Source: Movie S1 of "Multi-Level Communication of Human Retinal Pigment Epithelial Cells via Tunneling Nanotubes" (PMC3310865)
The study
The authors look for tunneling nanotubes, thin membrane tubes that can link separate animal cells, in cultures of ARPE-19, a nontransformed adult human retinal pigment epithelial line. They examine the structure of such tubes, how they arise and what might pass through them. In other cell types, two routes of formation had been reported: outgrowth of a protrusion towards a neighbour, or separation of cells that had been touching.

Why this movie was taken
It is part of the basic description of living, untreated cells in sparse culture. Differential interference contrast (DIC) was used to spare fragile structures from light damage; there is no fluorescent marker, and grey levels show relief only. Single panel, one image every 5 min; the printed clock runs from 00:00 to 03:30 (read as h:min; the caption says 3.3 h). Scale bar 50 µm.

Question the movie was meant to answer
Do thin connections arise between migrating cells, and if so how, and how do they behave relative to the cells and the dish over time?

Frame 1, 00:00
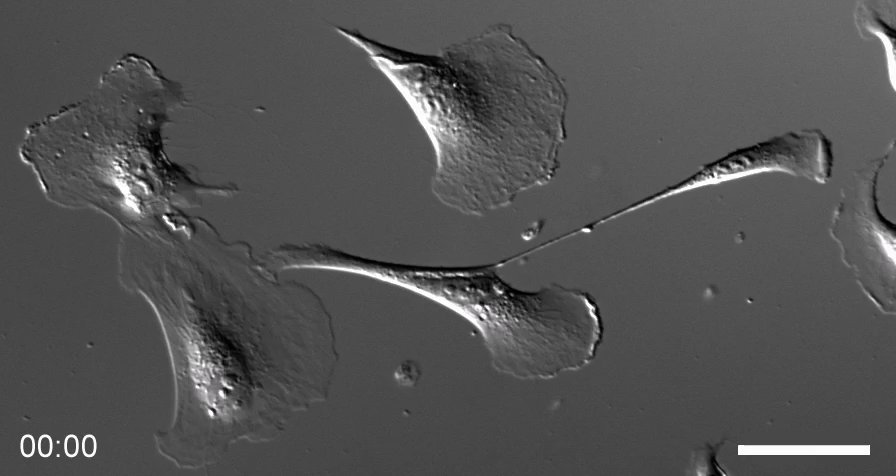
These are sparse ARPE-19 cells, which lack the neighbours that would hold them in an epithelial sheet and so crawl singly. In crawling cells generally, actin polymerisation pushes a flat lamellipodium forward, adhesions grip the dish, and actomyosin pulls the thick cell body and tail along behind. The cell at upper centre shows this polarity, with a broad ruffled fan opposite a tapered tail. The upper-left cell has fine fibres beside its concave edge, probably membrane left on adhesions as that edge withdrew.

Such movement brings cells together and apart, so a thin bridge could arise either by a protrusion reaching a neighbour or by membrane drawn out as touching cells separate. The movie can test which occurs, and whether the bridge is free of the dish.

Some contacts already exist. The two left-hand cells touch or overlap, and the central cell's long tail reaches the margin of the lower one. A straight strand, roughly 70 µm long with a small swelling, runs from the central cell's upper edge to a slender cell whose blunt, ruffled front points away from it. At that edge a narrow granular band, set off from the cell body by a seam, tapers into the strand; it may be a fold of the central cell or another cell's process lying along it. The arrangement suggests a tail stretched during separation, but its origin predates the recording. DIC relief alone cannot show whether the strand is suspended, open-ended or a true nanotube.

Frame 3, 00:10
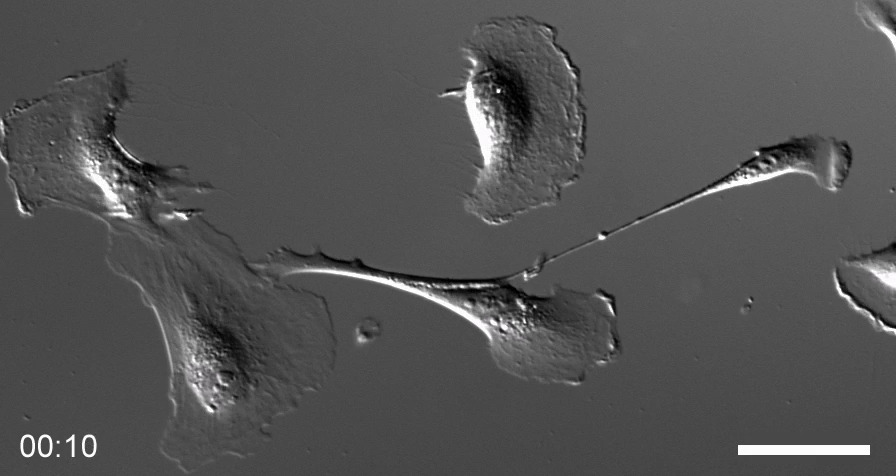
The upper-central cell is releasing its rear: its long tail shortens by roughly 45 µm, mostly in the first 5 min, while its front gains only about 7 µm. This suggests stored tension and actomyosin contraction pulled the tail in once its adhesions gave way. The cell becomes a crescent, leaving a short spike and fine fibres along its withdrawn edge. That supports the earlier reading of the upper-left cell's fibres as retraction fibres, a route to thin strands that need no neighbour.

The slender and central cells both advance several µm, yet their strand persists. It shifts a few µm sideways while staying straight, and its swelling moves along with it, as expected of a taut strand not fixed to the dish between its ends. A loose particle has lodged near its central-cell end, so that clump is probably not a cell outgrowth. No new connection forms, and the left-hand contacts hold.

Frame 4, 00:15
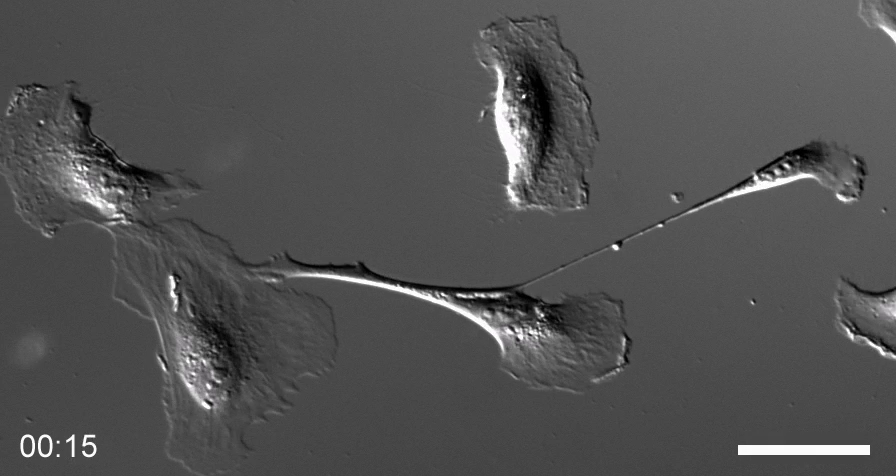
The pair joined by the strand is moving as a linked unit. Both cells push their fronts forward by about 5 µm, and the strand shifts bodily with them by about 6 µm. It stays straight, and its main swelling keeps almost the same distance from each end. Sliding across the dish without lagging or kinking strengthens the case that the strand is held at the two cells rather than stuck down between them. The clump beside it has gone, which supports calling it debris. A second, smaller bead is now visible; it may be cytoplasm or a vesicle, but one frame cannot show transport. The central cell's tail, by contrast, still holds near the lower-left cell.

The upper-central cell continues its retraction: its rear moves in by about 9 µm, its spike collapses to a remnant, and faint fibres remain on the dish. The upper-left cell also pulls in its pointed upper corner by about 20 µm, probably by local adhesion release. No new bridge forms.

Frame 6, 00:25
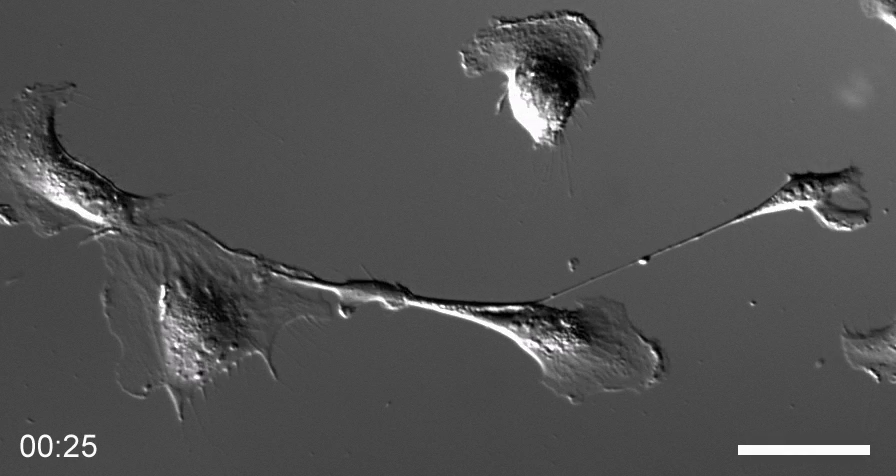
The upper-central cell is reorienting. It drops its broad lamella along one flank and the opposite end, keeping a compact fan only at the end facing away from the strand. Its rear comes in by about 24 µm while this fan barely advances, so contraction and adhesion release still outpace protrusion. The body becomes compact and trails taut retraction fibres that reach no neighbour.

The central cell's front gains about 13 µm, and the strand's base and swelling move with it by 11-12 µm. The strand stays straight and sweeps clear of a particle that keeps its place over the last 5 min, further evidence that its span is not glued down. The slender cell advances little but swings its front sideways, becoming two-lobed.

The lower-left cell withdraws its lower and central-facing lamellae, leaving spikes, and spreads on the opposite side. Contact with the central cell's tail persists. A small ruffled expansion appears on that tail, probably local actin protrusion, though which cell owns it is unclear. No new thin bridge appears.

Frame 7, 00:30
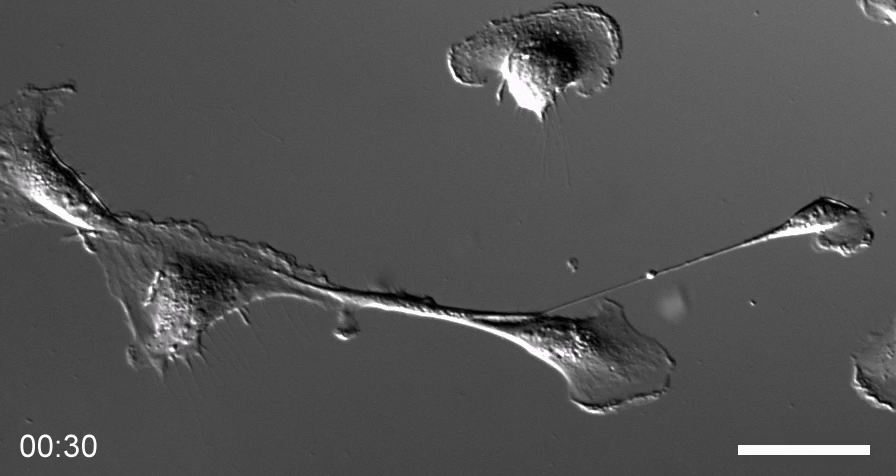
The upper-central cell has shifted from mainly contraction to renewed protrusion at its front. Its fan broadens from about 54 to 67 µm and curls around the body, probably through actin assembly, while the rear comes in by about 10 µm. The retraction fibres' far ends stay almost in place, so the fibres lengthen as the body leaves. These are dish-anchored threads made by withdrawal, with no partner cell.

The strand behaves differently. The slender cell drops its upper front lobe and swings onto the lower one, the central cell advances about 4 µm, and the strand follows both, moving 5-6 µm away from a stationary particle. The main swelling stays about 43 µm from the strand's base. The smaller bead fades to a slight thickening that remains about 22 µm beyond the main swelling, so its material probably spread along the strand rather than travelling to a cell.

The lower-left cell abandons the side it was spreading on, leaving many fine fibres, and extends a ruffled lamella along the central cell's tail. On that tail one small ruffle flattens, but the other grows into a stalked lobe about 10 µm across, and a granular, ruffled stretch forms along the opposite edge. Active, probably actin-driven membrane therefore persists there; which cell owns it is unclear. No new bridge appears.

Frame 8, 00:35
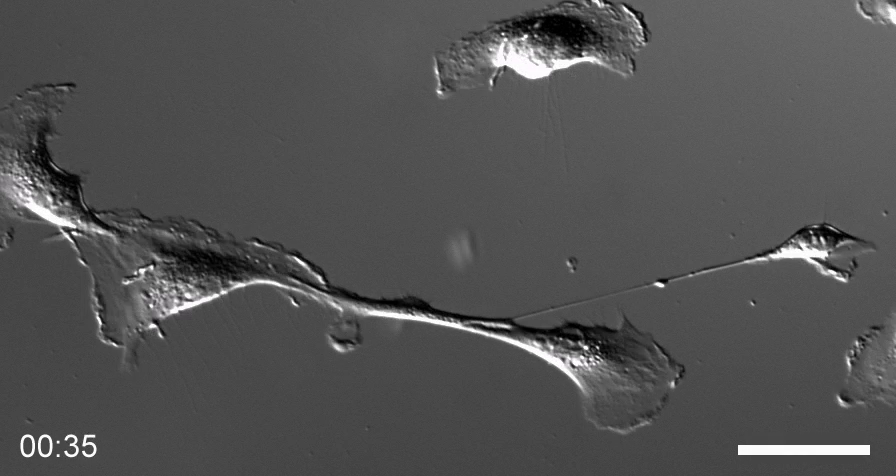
The upper-central cell now completes its switch to a sideways-spread crescent. Its rear advances about 16 µm and flattens into a smooth arc, while its fan widens from about 66 to 81 µm, probably by actin-driven protrusion at both wings as the rear contracts. Its retraction fibres lengthen without meeting a neighbour, though their faint far ends seem to draw in slightly.

The strand stays straight, but its geometry changes. The slender cell moves sideways about 9 µm, its front collapsing into narrow prongs, and the strand swings with it. At the other end, the strand rises from the blunt tip of a narrow process lying along the central cell, and this tip withdraws about 11 µm back along that cell's tail, putting the swelling about 57 µm from it instead of 43 µm. A clear seam separates the process from the central cell and ends where the strand begins. So the process is probably retracting, or being peeled back by the pull, rather than the strand sliding over the central cell's own surface. Its owner is unclear; it leads back to the granular, ruffled stretch of tail beside the lower-left cell's margin.

The lower-left cell pulls in its fibre-bearing edge but spreads again away from the central cell. No new bridge forms.

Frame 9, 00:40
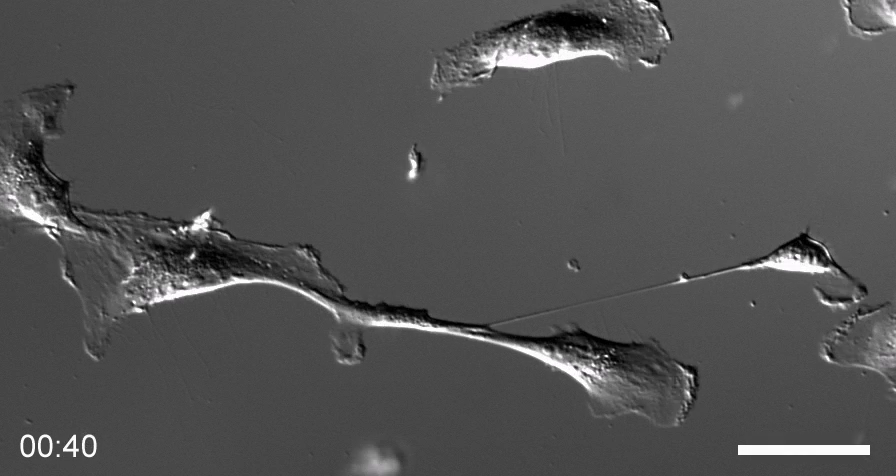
The strand is now changing along its own length rather than swinging. It stays straight and barely shifts sideways, but the narrow process that bears it withdraws another 10 µm or so back along the central cell's tail, and the swelling moves about 9 µm toward the slender cell, whose body backs up about 7 µm toward it. If this is the same swelling, it now sits about 76 µm from the process tip and distinctly closer to the slender cell. Withdrawal of the process explains only about half of that gain. The rest could be the bead travelling along the strand or the slender cell reeling in membrane; one interval cannot separate these.

The slender cell's ruffle swings about 10 µm toward the lower-right cell, which is spreading to meet it, leaving a narrow gap. The central cell's front pivots, gaining about 5 µm while giving up its lower margin. The lower-left cell spreads about 9 µm away from it; the clump on its upper edge is probably debris. The upper-central cell extends one wing about 9 µm. No new bridge forms.

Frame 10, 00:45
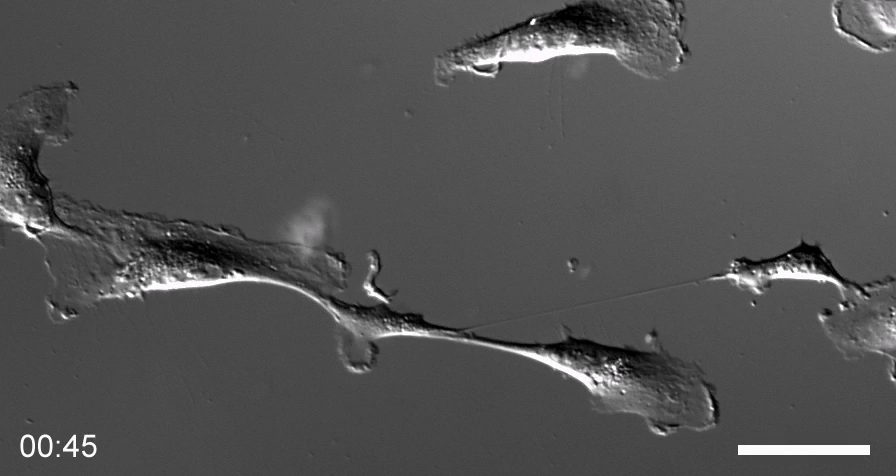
The slender cell is pulling its tapered tail and the strand's swelling toward its body. The swelling is no longer separate, and the cell's rear is now thicker, granular and blebby, so the bead has probably merged with it, either by travelling along the strand or by tail retraction. The process at the strand's other end withdraws another 10 µm or so along the central cell's tail while that cell's front gains about 8 µm, and the granular body it leads back to thickens. This third similar step in a row fits steady retraction or peeling of a process rather than a sudden release. The thin span is now about 95 µm, still straight and barely shifted sideways.

The slender cell's front now meets or overlaps the lower-right cell. This contact arose by a short protrusion meeting a spreading margin, but made no thin bridge.

The lower-left cell swings its outer corner about 20 µm sideways and extends its lamella about 10 µm along the central cell's tail. The clump on its upper edge has gone, supporting debris. The upper-central cell's opposite wing advances about 7 µm.

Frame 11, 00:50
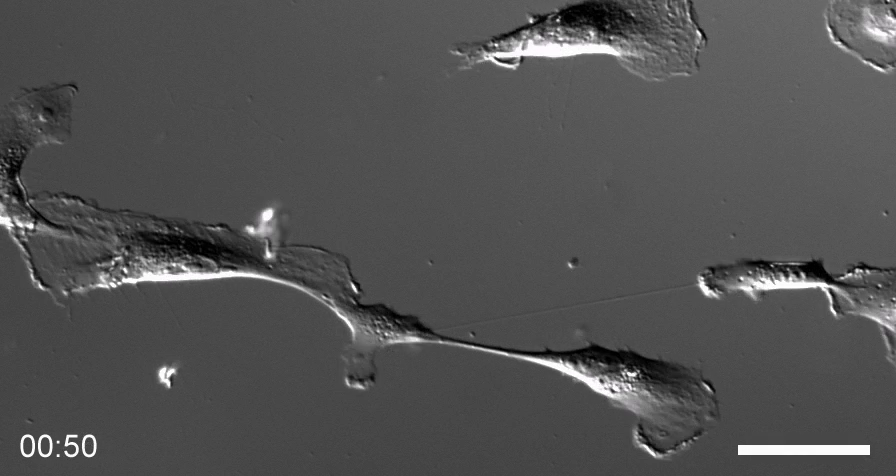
The slender cell has lost its tapered tail: its rear is now a blunt, rounded knob about 10 µm nearer the central cell, with the thin strand emerging directly from it. This extends the merging seen earlier, probably as cytoplasm flows into the former tail or the body is drawn along the strand. The process at the other end draws back another 10 µm or so and is now only a short taper on a granular expansion that lies between the lower-left cell and the central cell's thin tail. The span therefore lengthens only slightly, to about 100 µm, and stays straight. The slender cell's contact with the lower-right cell persists as a narrow neck.

The upper-central cell now polarises along its length, one wing withdrawing about 7 µm while the opposite fan gains about as much.

The upper-left cell pulls its concave edge back about 9 µm, but the lower-left cell spreads after it, so contact holds and no strand is drawn out. The lower-left cell loses its outer ruffled corner while its other lamella broadens toward the central cell's tail. The central cell extends a new lower lobe, steering its front away from the strand. No new thin bridge forms.

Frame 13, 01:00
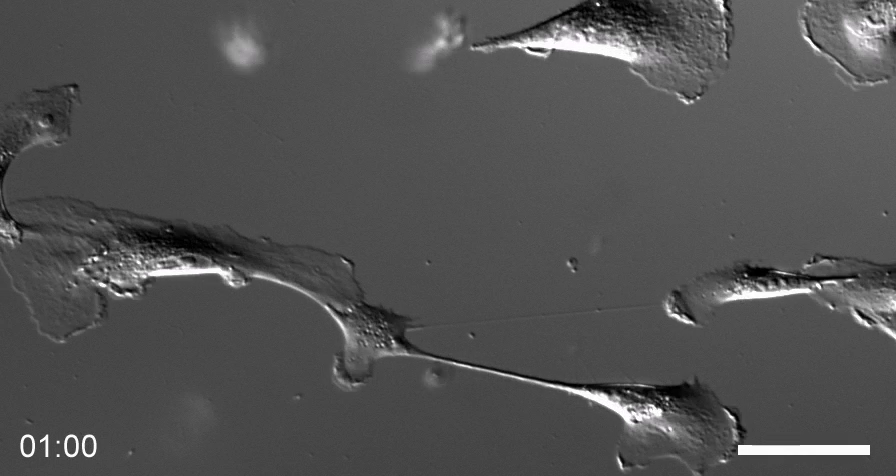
The slender cell is now probably reversing direction. Its rounded former rear has flattened into a thin lamella with a ruffled edge and advanced about 13 µm toward the central cell, which looks like renewed actin protrusion rather than only recoil. The strand follows this end, stays straight and shortens slightly to about 95 µm, so it tolerates approach without visibly slackening. A tiny bead on it moves along with the slender cell's advancing end, ending about 26 µm from it and perhaps 2 µm nearer than at 00:55, which is too little to show transport.

At the other end the strand's base draws back about 8 µm in 10 min, slower than before, onto the spiky edge of the granular expansion, and now stands clear of the central cell's thin tail. The strand therefore ends on that expansion rather than on the tail itself, but whether the expansion belongs to the central cell, the lower-left cell or neither is still unclear.

The central cell advances about 10 µm as its narrow tail lengthens from about 43 to 63 µm, probably stretched by traction. The lower-left cell spreads its outer lobe about 14 µm, and the upper-central cell now moves fan-first with a tapered tail. No new thin bridge forms.

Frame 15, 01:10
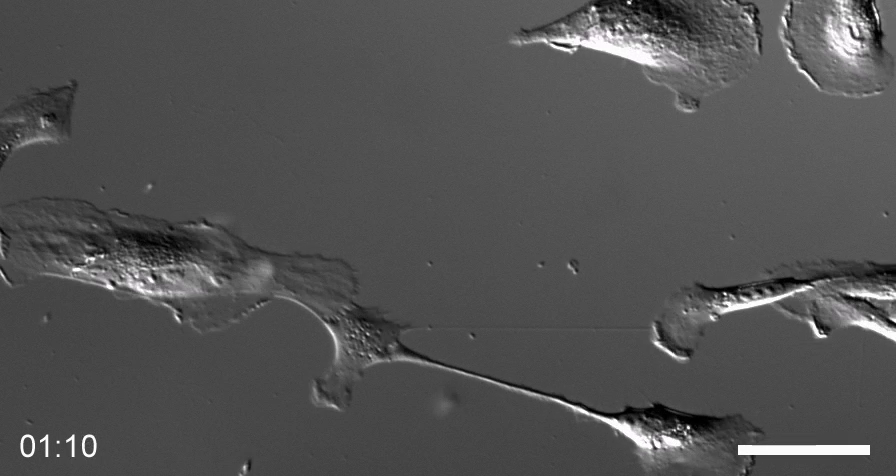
The slender cell's reversal now looks established: its former rear is a curved, ruffled lamellipodium that moves about 13 µm sideways and 4-5 µm toward the central cell. The strand follows that end by about 9 µm yet stays straight and about 94 µm long, pivoting around its other junction. That junction, on a spike of the granular expansion, has nearly stopped moving back, so the process that carried it has probably finished withdrawing into the expansion.

Contact at the far left is lost in view: the upper-left cell withdraws its tapered edge within 5 min as the lower-left cell spreads flat. No strand is visible across the gap, so separation need not leave a bridge, though the cells continue beyond the field. The lower-left cell's free lobe is replaced stepwise toward the central cell, probably by actin protrusion on one side and retraction on the other.

The central cell pulls ahead, lengthening its tail by roughly 10 µm. The upper-central cell and the upper-right cell converge, narrowing their gap from about 26 to 8 µm without touching.

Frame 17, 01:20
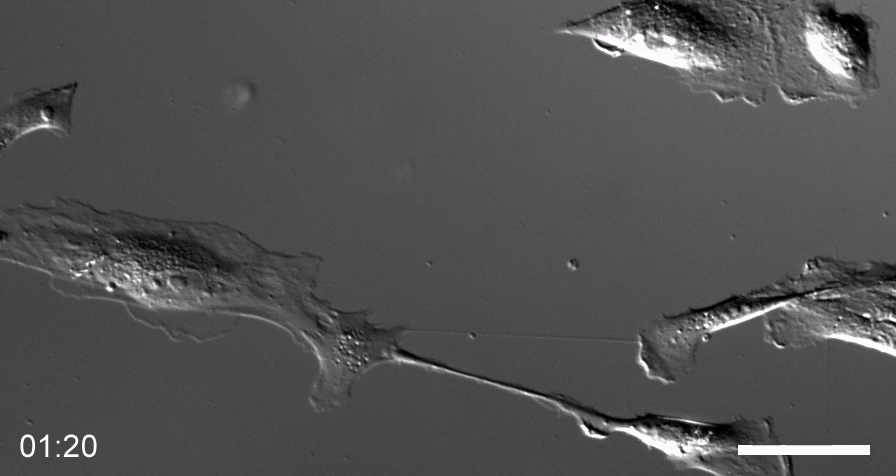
Two separate cells have now joined edge to edge. The upper-central and upper-right cells first touch by 01:15, and by 01:20 their lamellae meet along a jagged seam, with only a notch left at the free margin. Broad actin-driven sheets probably closed the gap; no thin protrusion is seen leading the way. Whether junctions are forming or the edges merely overlap is unclear. The upper-central cell's tail comes in by about 18 µm, mostly in the last 5 min, consistent with rear release.

The slender cell's reversed front advances another 6 µm or so toward the strand's other junction and shifts about 5 µm sideways. The strand pivots with it and shortens to about 87 µm without visible sag, so membrane is probably being reabsorbed or tension relaxed elastically. It now reaches a stationary particle without kinking there. The junction on the spiky, granular expansion still holds its place.

The lower-left cell withdraws its upper lobe by about 13 µm; the central cell advances slightly. No new bridge forms.

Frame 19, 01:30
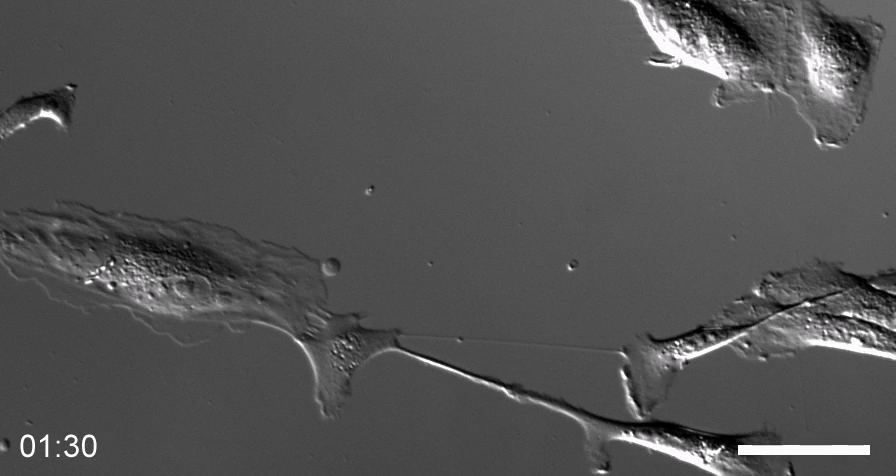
The slender cell's reversed front is turning back toward the central cell. Its lower lobe advances roughly 16 µm, mostly after 01:25, and almost meets the central cell near the base of its tail; touching cannot be separated from a very narrow gap. The strand-bearing corner moves about 6 µm, and the strand shortens slightly to about 85 µm without visible slack.

The particle the strand had reached is no longer stationary: it moves about 4 µm with the strand while nearby dish particles stay put, keeping its distance from the slender cell. It has probably stuck to the strand, so external debris can mimic a bead. The far junction still holds.

The central cell extends a new side lobe by about 13 µm. A tail swelling shifts toward the granular expansion, possibly travelling cytoplasm.

The joined upper cells stay in contact. The upper-central cell's tail retracts by at least 27 µm and its lamella beside the seam withdraws, leaving short fibres, while its neighbour protrudes about 17 µm. No new bridge forms.

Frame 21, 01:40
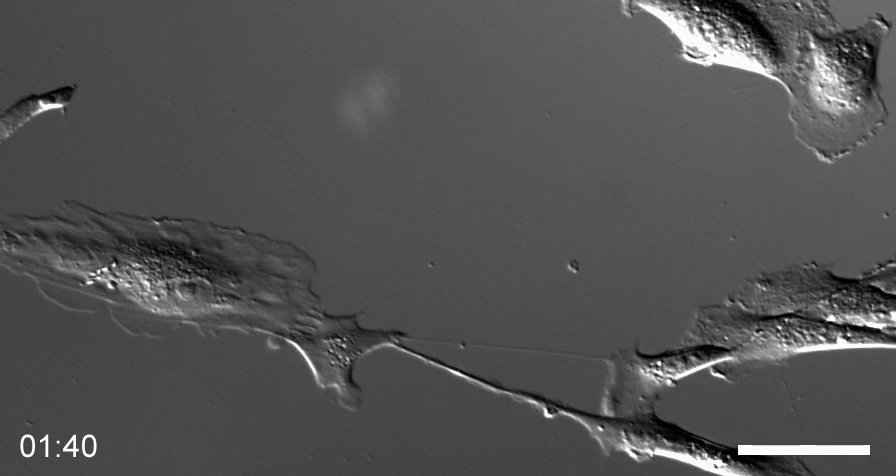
The slender cell has now reached the central cell: its lower lobe meets or overlaps the base of that cell's tail along roughly 15-20 µm. A broad, probably actin-driven lamella made this contact, so the two cells touch directly while the older strand persists above. The dark ridge across the lower-right cell, probably the slender cell's former front, vanishes after 01:35, consistent with rapid rear retraction.

As the reversed front advances about 8 µm, the strand shortens to about 78 µm and stays straight. Most of the loss lies between the attached particle and the slender cell. The particle now keeps nearly constant distance from the far junction, which fits membrane uptake at the slender-cell end better than uniform recoil.

The central cell withdraws its side lobe. In the upper pair, the upper-central cell's lamella beside the seam collapses by 01:35, leaving fibres; its partner's fan advances about 5 µm, and their free margins form one smooth arc, probably under tension. No new bridge forms.

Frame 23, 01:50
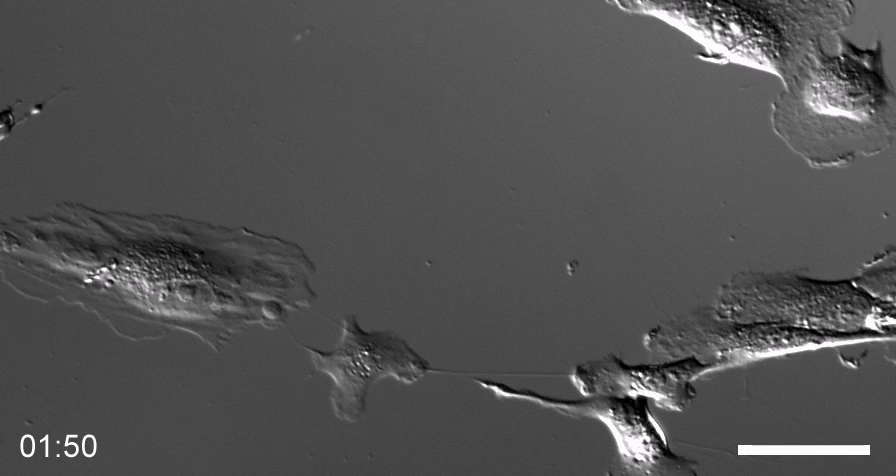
The granular expansion that holds the strand's far end has come apart from both neighbours and now looks like a separate small cell or an anucleate fragment; no nucleus is resolved. It may therefore own the narrow process that earlier lay along the central cell, so the strand would have linked the slender cell to this body rather than to the central cell. By 01:45 only narrow straps join it to the lower-left cell; by 01:50 a gap has opened, with spikes and faint threads that may still bridge it, which would fit formation by separation. The central cell's tail lets go after 01:45, recoiling by at least 25 µm to a tapered free tip, as its body compacts and its front withdraws.

The strand survives that release, swings about 10 µm and shortens to about 56 µm, still straight. Until 01:45 the attached particle nears the expansion while keeping its distance from the slender cell, so the expansion end can also take up strand, probably as its lobe advances. The particle is then lost from view.

The slender cell's broad front narrows to a blunt knob. The upper pair stays joined, and the upper-left cell retracts, leaving a partnerless fibre.

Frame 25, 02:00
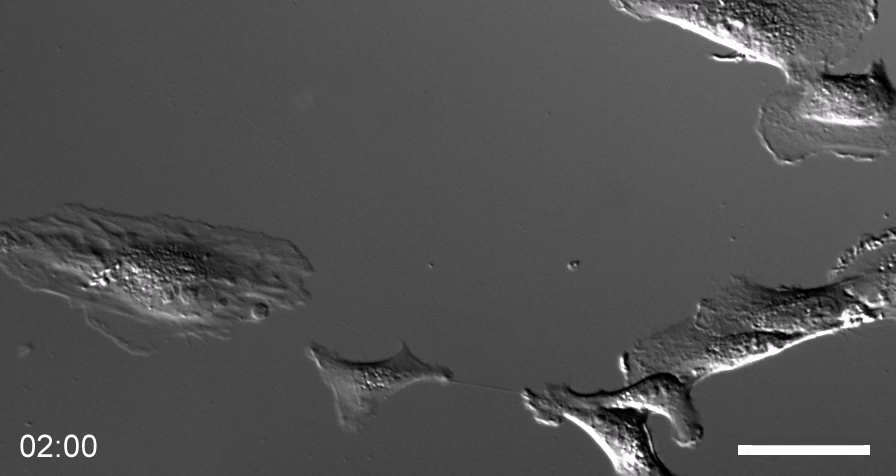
The strand nearly halves in length, from about 56 to 29 µm, almost all after 01:55, and still shows no sag. Its expansion end moves about 8 µm inward. The other end shifts roughly 19 µm onto a ruffled knob where the slender cell and the central cell's recoiled tail now overlap. Either the slender cell extended along the strand and took it up, or the strand was captured by that tail; DIC cannot tell whose membrane now anchors it.

The expansion becomes a concave-sided triangle, consistent with contractile tension between corner adhesions. Its threads toward the lower-left cell are no longer visible, so any bridge formed by that separation was short-lived.

The slender cell pushes its other lobe about 15 µm around the central cell. Meanwhile the lower-right cell's lamella advances about 9 µm, mostly after 01:55, broadening contact with the slender cell through a sheet, not a thread. The upper pair still touches as its lower fan gains about 6 µm. No new thin bridge forms.

